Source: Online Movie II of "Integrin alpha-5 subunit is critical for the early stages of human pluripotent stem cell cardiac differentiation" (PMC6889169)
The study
The authors turn human embryonic stem cells into heart muscle cells in a flat culture, using small molecules that first activate and then block Wnt signalling. They ask what integrins, the receptors that bind cells to the extracellular matrix, do in this process, and in other cultures they lower one integrin subunit with a doxycycline-induced CRISPRi system.

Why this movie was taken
It shows the culture at day 15 of the protocol without doxycycline, through a 10X objective; a companion movie shows 4X. The cells are HES3 NKX2-5eGFP/w, which make eGFP (green) under the control of the cardiac gene NKX2-5. It is not stated whether this dish is the parent line or the CRISPRi line left untreated. There is a single panel: the first frame is brightfield (grey) and the last is green fluorescence. No clock or scale bar is visible in these two frames, and the frame interval is not given for this movie.

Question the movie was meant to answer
How is the cell layer organised at day 15, where is the eGFP reporter seen, and does the layer move or stay still?

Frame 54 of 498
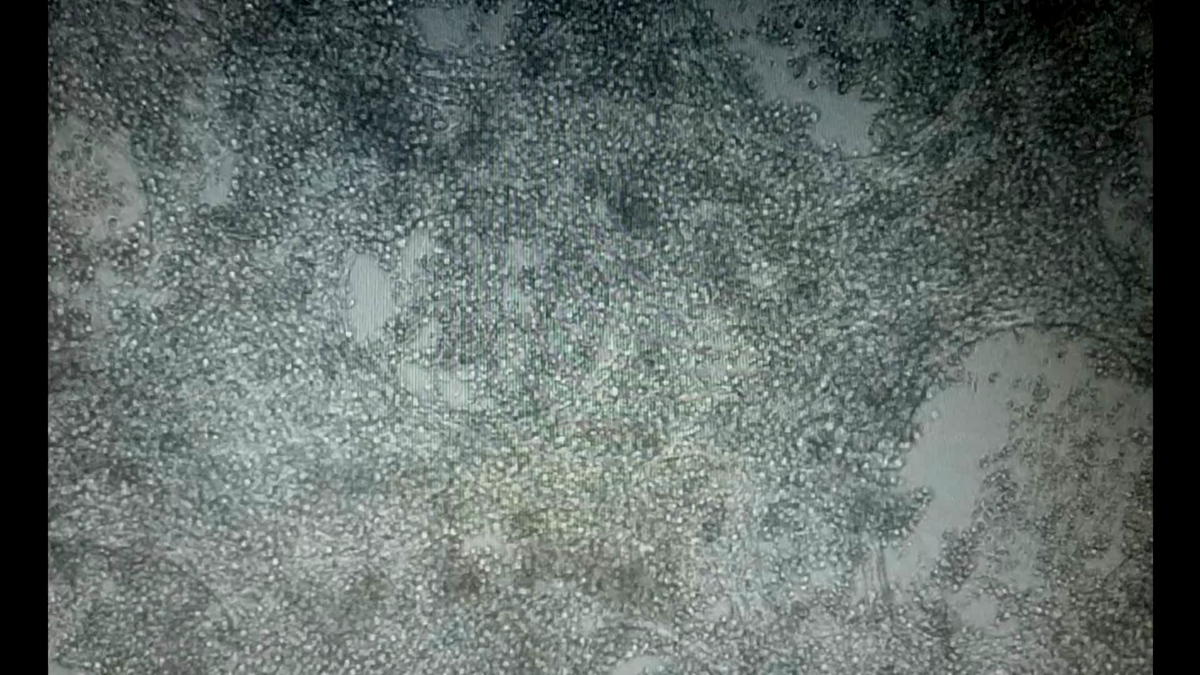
These human embryonic stem cells, steered through Wnt activation and then inhibition, should by day 15 have become a sheet rich in cardiomyocytes, probably mixed with non-muscle cells. In cardiomyocytes generally, each action potential lets calcium in and triggers its release from the sarcoplasmic reticulum, so the sarcomeres shorten. Gap junctions pass excitation from cell to cell, while cadherin junctions and integrins carry the force to neighbours and matrix. This dish received no doxycycline, so no CRISPRi knockdown was induced; it shows how the layer is built and whether it moves when integrin levels are not experimentally lowered.

The cells have formed a dense, continuous and uneven layer, darker where they are probably piled thicker, with small refractile bodies throughout that may be rounded cells lying on top. Gaps interrupt the sheet. Around the largest, the tissue ends in a smooth, curved border with fibres running along it, and thin parallel strands span its lower end, while sparser cells and clumps remain inside. This shape suggests a cohesive layer under tension, pulled back from weakly attached areas, though patchy growth or cell loss could also leave holes. Brightfield cannot reveal NKX2-5-driven eGFP, so cardiac identity is not yet shown, and one frame cannot show beating.

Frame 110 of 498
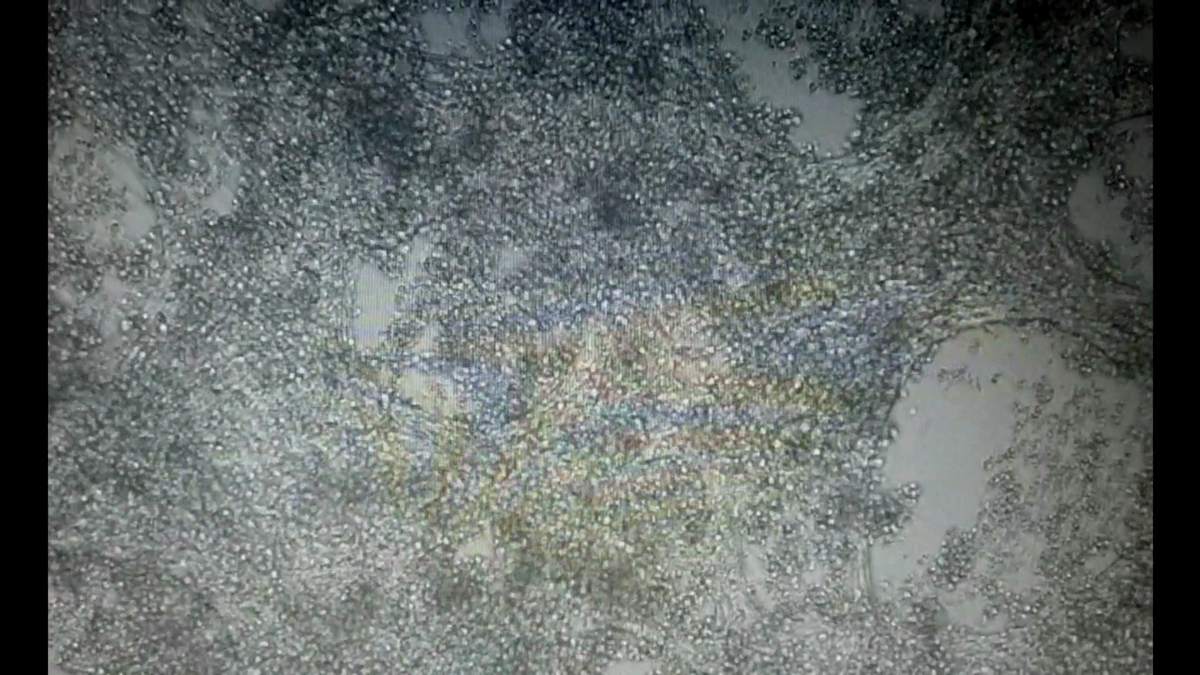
The layer is moving: it is drawn in three times and released between pulls, as expected of a beating cardiomyocyte sheet. The border of the largest gap is pulled away from the gap, springs back and is pulled again, and now sits close to its furthest pull. The bare strip beside it has widened while the sparse cells within the gap hardly shift. Tissue on the opposite side of the sheet moves the same way, but only about half as far or less, so the tissue between must shorten. Such uneven, reversible strain argues against simple stage or camera movement.

The far side also turns first: it is already more than half released while the border is still held. Probably, sarcomeres shorten in coupled cells and adhesions pass the force on, so a poorly anchored border travels far. The return of the gaps to similar shapes suggests elastic recoil of a cohesive sheet; slow migration or tearing would not reverse like this. This also supports the earlier idea of tissue under tension. Beat rate cannot be given without a frame interval, and the shifting coloured bands are probably a screen-filming artefact, not eGFP.

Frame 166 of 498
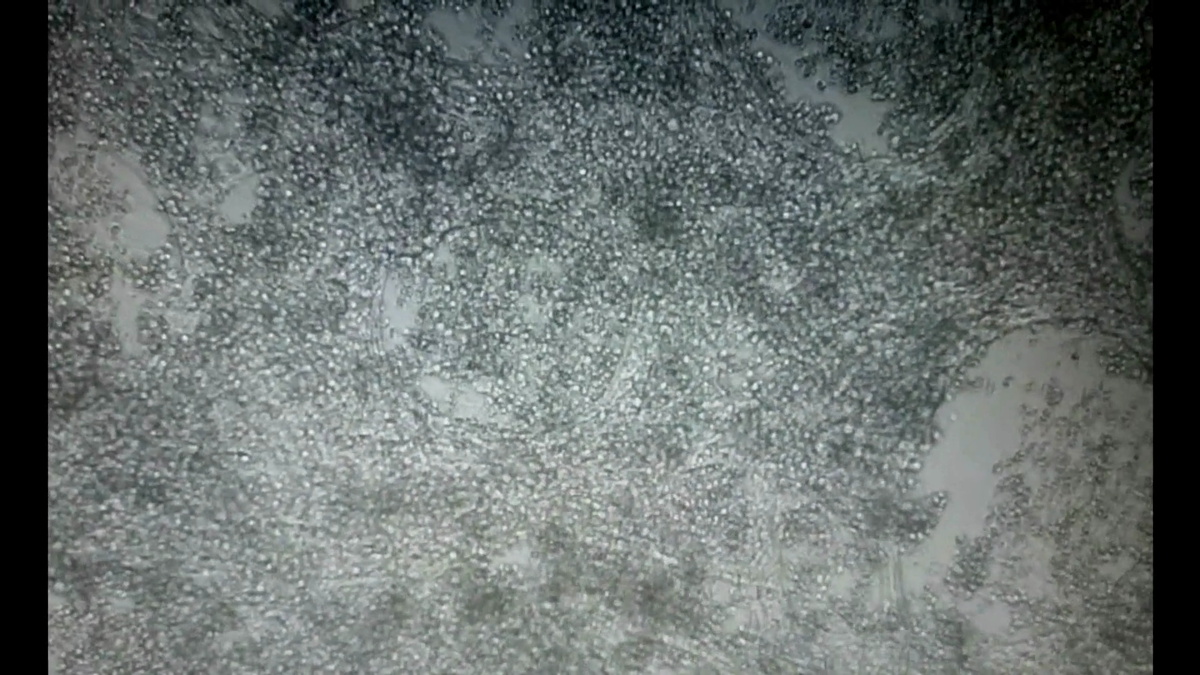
The sheet goes on beating. The border of the largest gap is drawn in twice more and let out each time, and it is now late in release, with about a quarter of the pull still left while the far side is already back at rest. The border is drawn in by nearly the same amount each time, so there is no visible fatigue, tearing or lasting shift. That probably means repeated calcium release and reuptake, with an elastic matrix and adhesions restoring length.

Tissue on the opposite side moves the same way, only less, and it leads both into the pull and out of it. Sparse cells inside the largest gap stay almost still, showing the substrate is not moving. One small inner gap opens during the pull and narrows on release. Its outer rim travels with the sheet, while cells along its other edge stay in place, just as in the largest gap. So this gap probably opens because a mobile sheet slides past anchored cells, rather than because strong muscle patches stretch weaker ones. The coloured bands have faded while beating continues, supporting an imaging artefact.

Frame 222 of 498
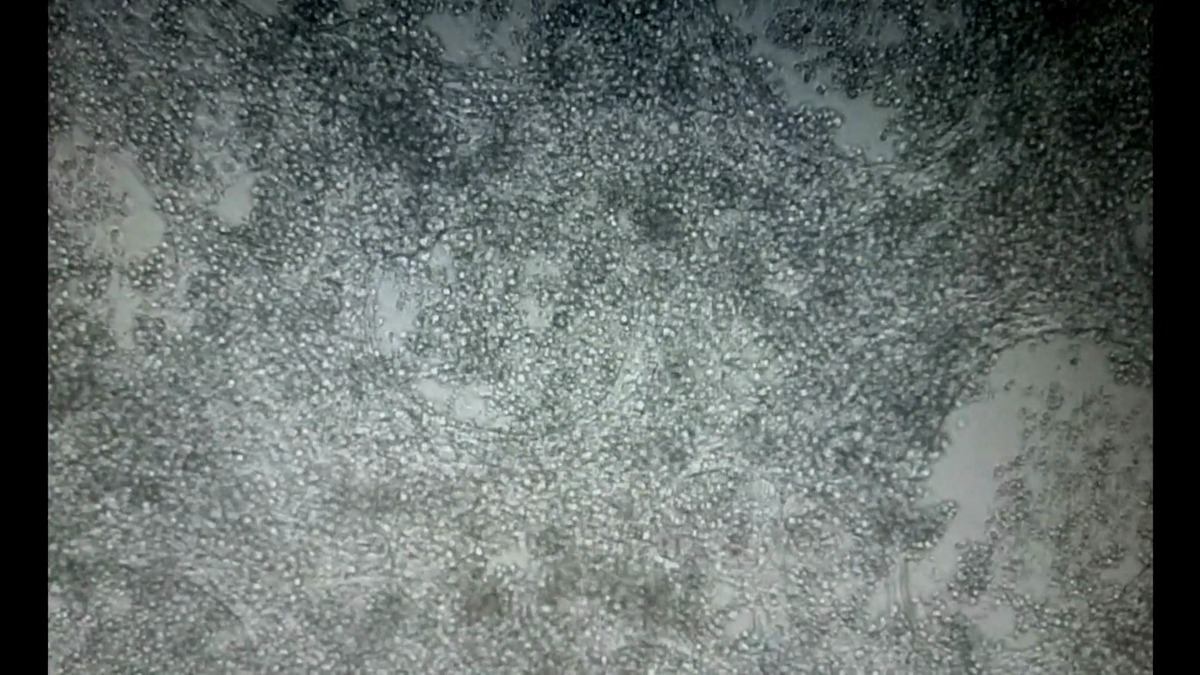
The sheet is still contracting: the border of the largest gap is drawn in, released, drawn in again by the same amount, then relaxes. It now rests further outward than in the previous frame, so that frame caught a late, incomplete release rather than full length. The next pull is just starting, faintly and first on the far side. The strands and border stay intact, again with no sign of tearing.

Timing differs across the tissue. The rim of the small inner gap is pulled open while the big border is only partly drawn in, and it has come back while that border remains pulled; it recovers first after both beats. The far side reaches its peak about four frames before the border, roughly a sixth of a beat of about 24 frames. This shows that regions shorten and relax at slightly different times. Conduction delay through gap junctions, or slower recoil of the poorly anchored border, could explain it, and motion alone cannot choose. Sparse cells within the large gap remain nearly still, as expected if they are not mechanically coupled to the sheet.

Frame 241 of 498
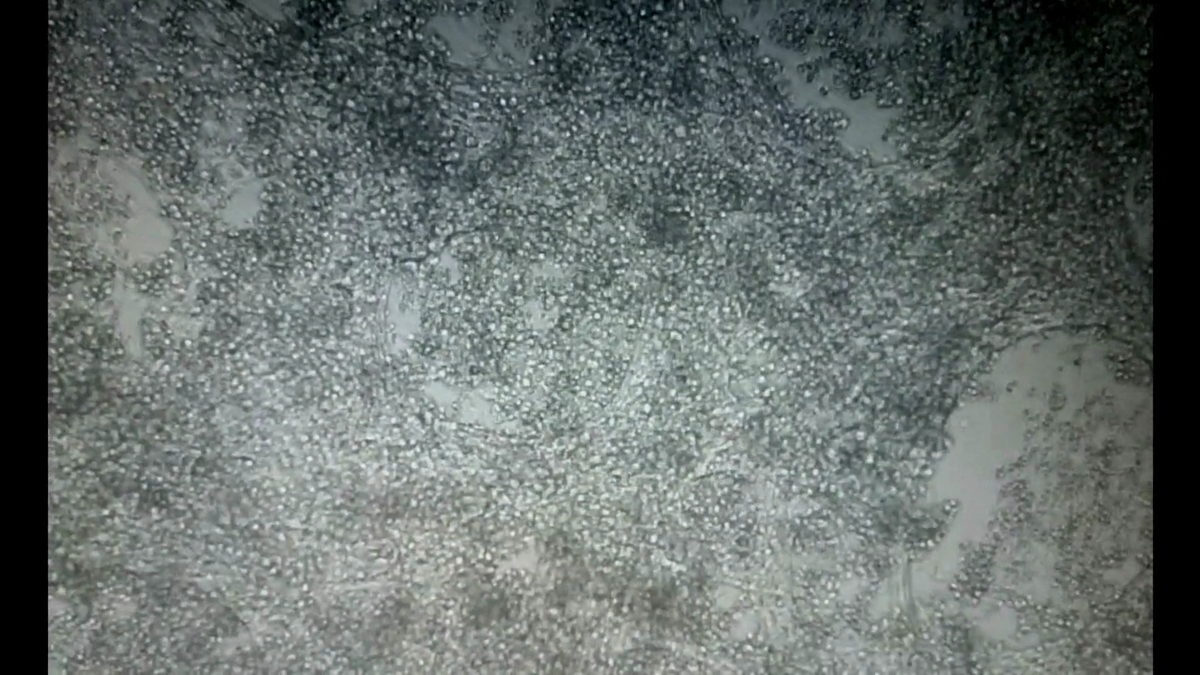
The sheet completes one beat, with the regions shortening in sequence. The small inner gap opens almost fully at the start, as its rim facing away from the largest gap is pulled off, while the largest gap's border has moved only about half its distance. That border reaches its furthest point about three frames later and then lengthens back as the inner gap closes. The far side leads but does not move furthest: tissue between the inner gap and the largest gap travels half as far again, so the region around the inner gap shortens by about 7% at the peak. The stretch from there to the border is first lengthened by about 4% and then slightly shortened during release. The rest could follow the far side through electrical coupling or mechanical drag. The movie cannot separate these.

On the far side, shortening is quicker than release; at the border the two are nearly equal. In cardiomyocytes generally, calcium release is fast and reuptake by SERCA is slower, which would fit, though tissue recoil also contributes.

The tissue is back at its resting length, apart from a small remainder at the border. Borders and strands return intact, and cells in the largest gap stay still.

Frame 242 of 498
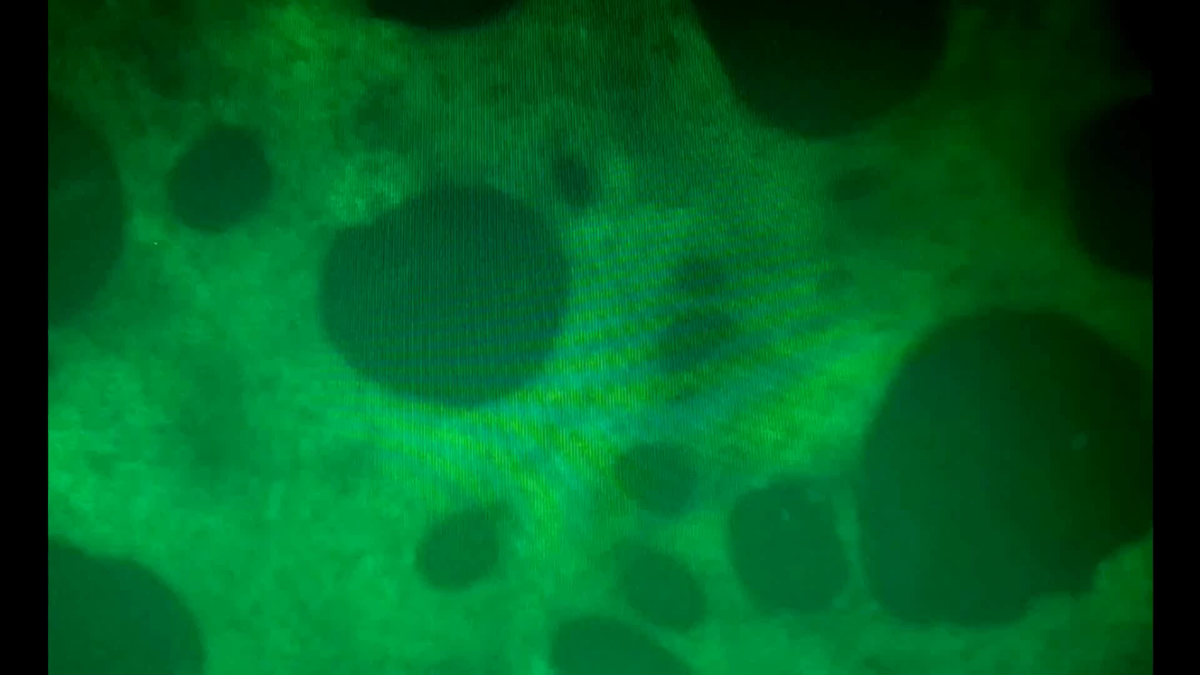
Much of this layer has switched on NKX2-5: eGFP fills a broad, connected network, supporting the cardiac identity that brightfield left open. In this line eGFP is read from the NKX2-5 locus, so it reports the transcription programme of cardiac progenitors and cardiomyocytes, not contraction itself.

The switch to fluorescence is a cut, not a tissue change, and the field is the same or nearly so. The largest gap, the gaps along the edges and the strands beside the largest gap all reappear as eGFP-dark areas and a thin eGFP-positive bridge. The large round dark area near the middle was not a bare gap in brightfield: the small inner gap lay along its rim, and the rest was packed with cells. These are therefore probably eGFP-negative cells lying in a hole in the eGFP-positive sheet. Areas that hardly moved in brightfield tend to be dark here, so the moving sheet and the reporter largely coincide. The smooth, curved borders and the bridge suit a cohesive cardiac sheet pulling on its edges.

Uneven eGFP may reflect expression, cell mixture or thickness, though uneven lighting and the screen-like bands prevent a cell-by-cell reading. This single fluorescent frame cannot show whether the eGFP-positive tissue beats.

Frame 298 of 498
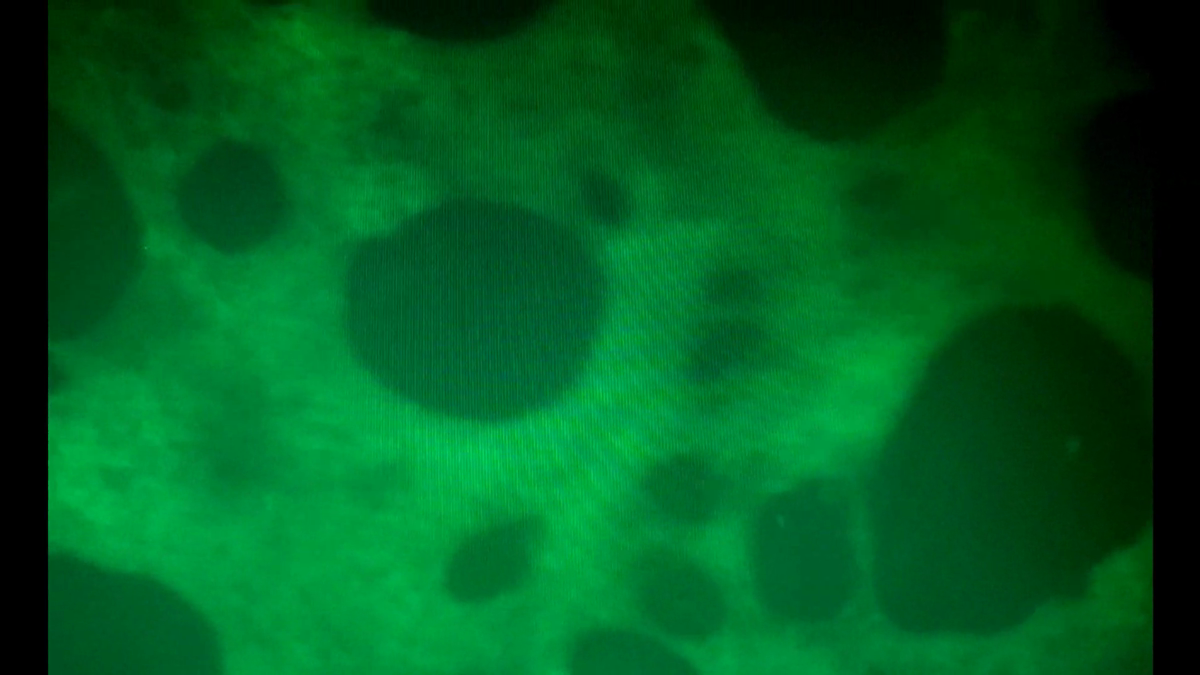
The eGFP-positive network is beating, which links the NKX2-5 programme to contracting tissue, although passive non-muscle cells may be carried along. The sheet was still pulled when fluorescence began; it has since released, been pulled twice more and is now late in another release. Tissue on the central gap's far side from the largest gap is already back at rest, while the largest gap's near border is still drawn in by nearly a third of its travel. The central gap, which narrows during a pull, has regained much of its width.

At the peaks, the central gap narrows by about 7% and the tissue between it and the next small gap on the far side shortens by about a tenth, while the strip between the central and largest gaps is stretched by about 3% early in the pull. The visible sheet therefore shortens mainly around and beyond the central gap. This again fits staggered contraction and release, although unequal recoil may contribute. Specks inside two dark areas stay almost still, arguing against stage movement.

The thin bridge stays intact. eGFP is a stable protein, not a calcium sensor, so it reports these beats only through tissue displacement.

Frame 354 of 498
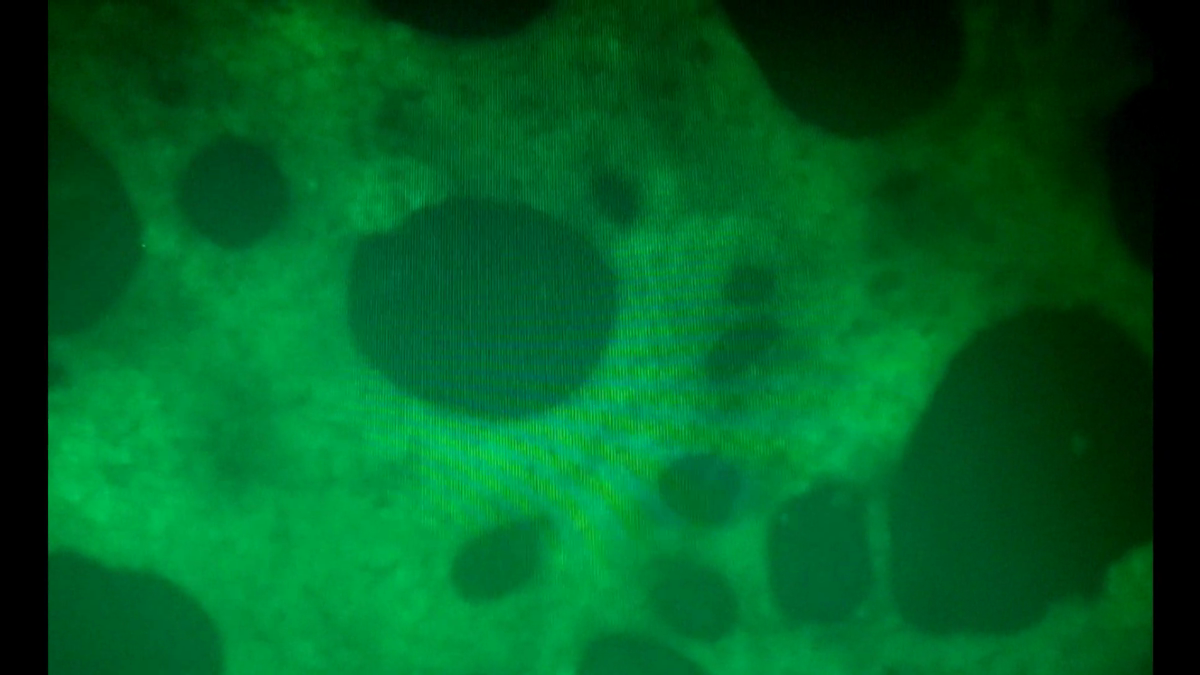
The eGFP-positive sheet completes two more reversible excursions. Tissue bordering the largest gap is pulled away from it and then returns, ending further outward than before, because the previous frame still held some shortening. Specks inside the gaps hardly move as the gap borders slide past them, so the tissue is straining over a still substrate.

The second beat is sequential. Tissue on the central gap's far side from the largest gap shifts first, while the largest gap's border has moved only a little. That border then reaches its furthest pull as the far side is already returning and the central gap narrows. Probably, cardiomyocytes beyond the central gap shorten earlier, and the rest follows by coupling or drag; tissue out of view may contribute. Earlier does not mean further: the far side travels only about half as far as the largest gap's border, so tissue between them shortens as well. The thin bridge survives, with no visible fatigue or tearing.

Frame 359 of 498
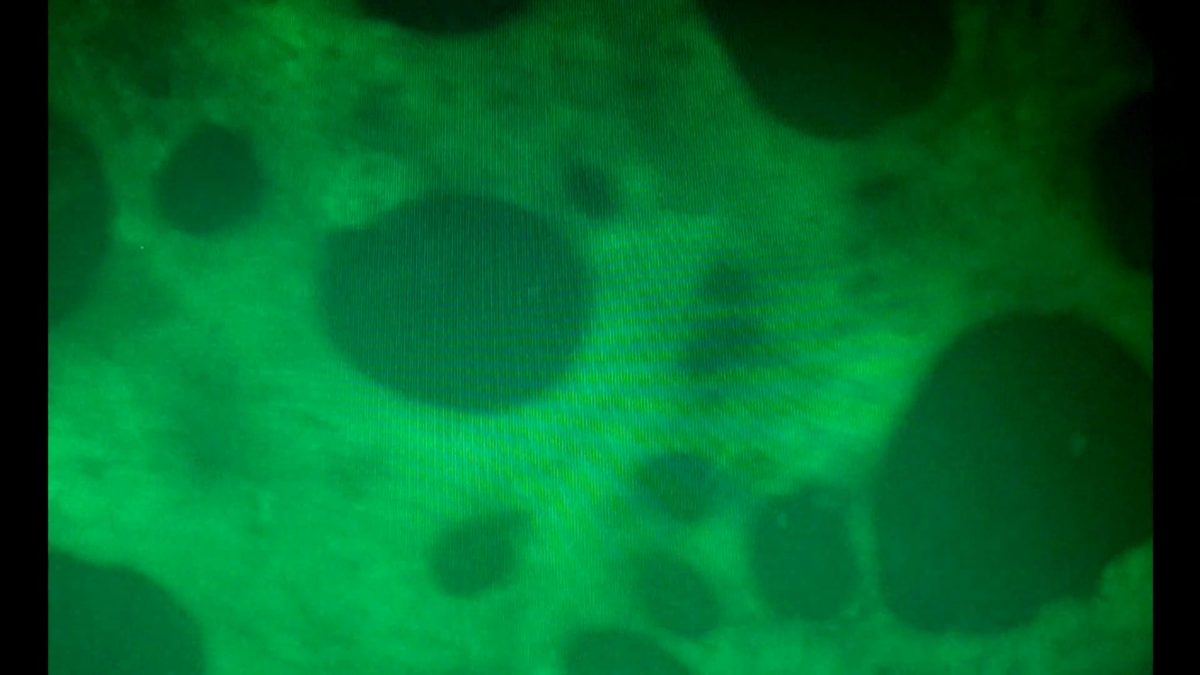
The eGFP-positive sheet starts another beat, with most of the visible pull arriving between two successive pictures. A brisk onset fits near-synchronous calcium release in coupled cardiomyocytes, as expected from other work, although calcium is not measured here; because the filmed screen holds each picture for about three frames, neither the abruptness nor the hold can be timed more finely.

The pull is graded across the tissue. The central gap's far edge moves most. The small gap beyond it moves less, so the tissue between them has already shortened by about 6%. The largest gap's near border moves about half as far as the central gap's far edge, and its opposite side hardly at all. The central gap and the strip between it and the largest gap are therefore slightly stretched, each by 2 to 3%, not shortened. The earliest shortening in view thus lies beyond the central gap and probably continues outside this field, because the small gap is carried along too. The cells nearer the largest gap are either being dragged or have yet to contract.

The thin bridge travels intact. Specks stay put as borders pass, but only the uneven displacement clearly excludes stage movement, since specks could lie on the optics.

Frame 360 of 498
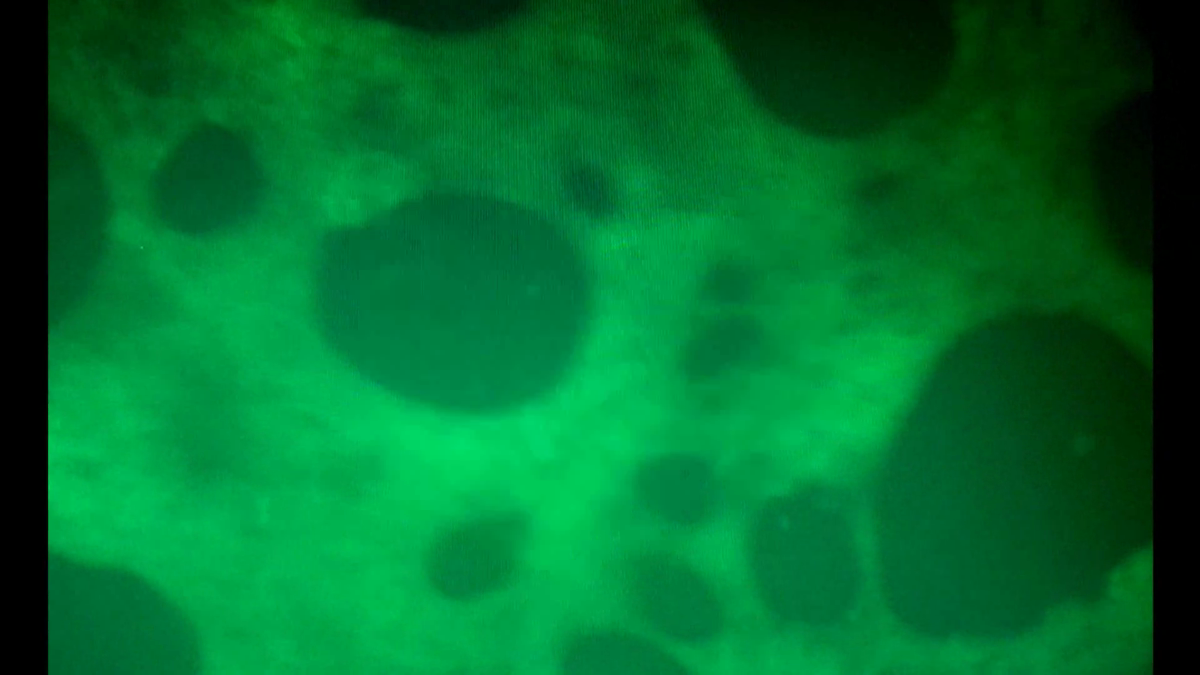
The eGFP-positive sheet stays in the pull, with no release yet; nothing new can be read from its length in this single step. The far tissue seems to creep further, but the camera is refocusing: the picture brightens and blurs and the whole field becomes slightly larger, across the pull as well as along it. That enlargement can account for most of the apparent shift and for the slight extra stretch between the central and largest gaps. The graded pattern of the pull is otherwise unchanged, with the central gap's far edge displaced most and the opposite side of the largest gap least. Probably the cardiomyocytes' cross-bridges are still developing or holding force.

The brighter signal is not new reporter: eGFP cannot accumulate across a whole sheet in one frame, and the screen-like bands fade at the same moment. With the bands gone, two dim patches between the gaps are easier to tell apart, with a thin eGFP-positive strip between them; they are probably thin or eGFP-poor spots, perhaps small holes.

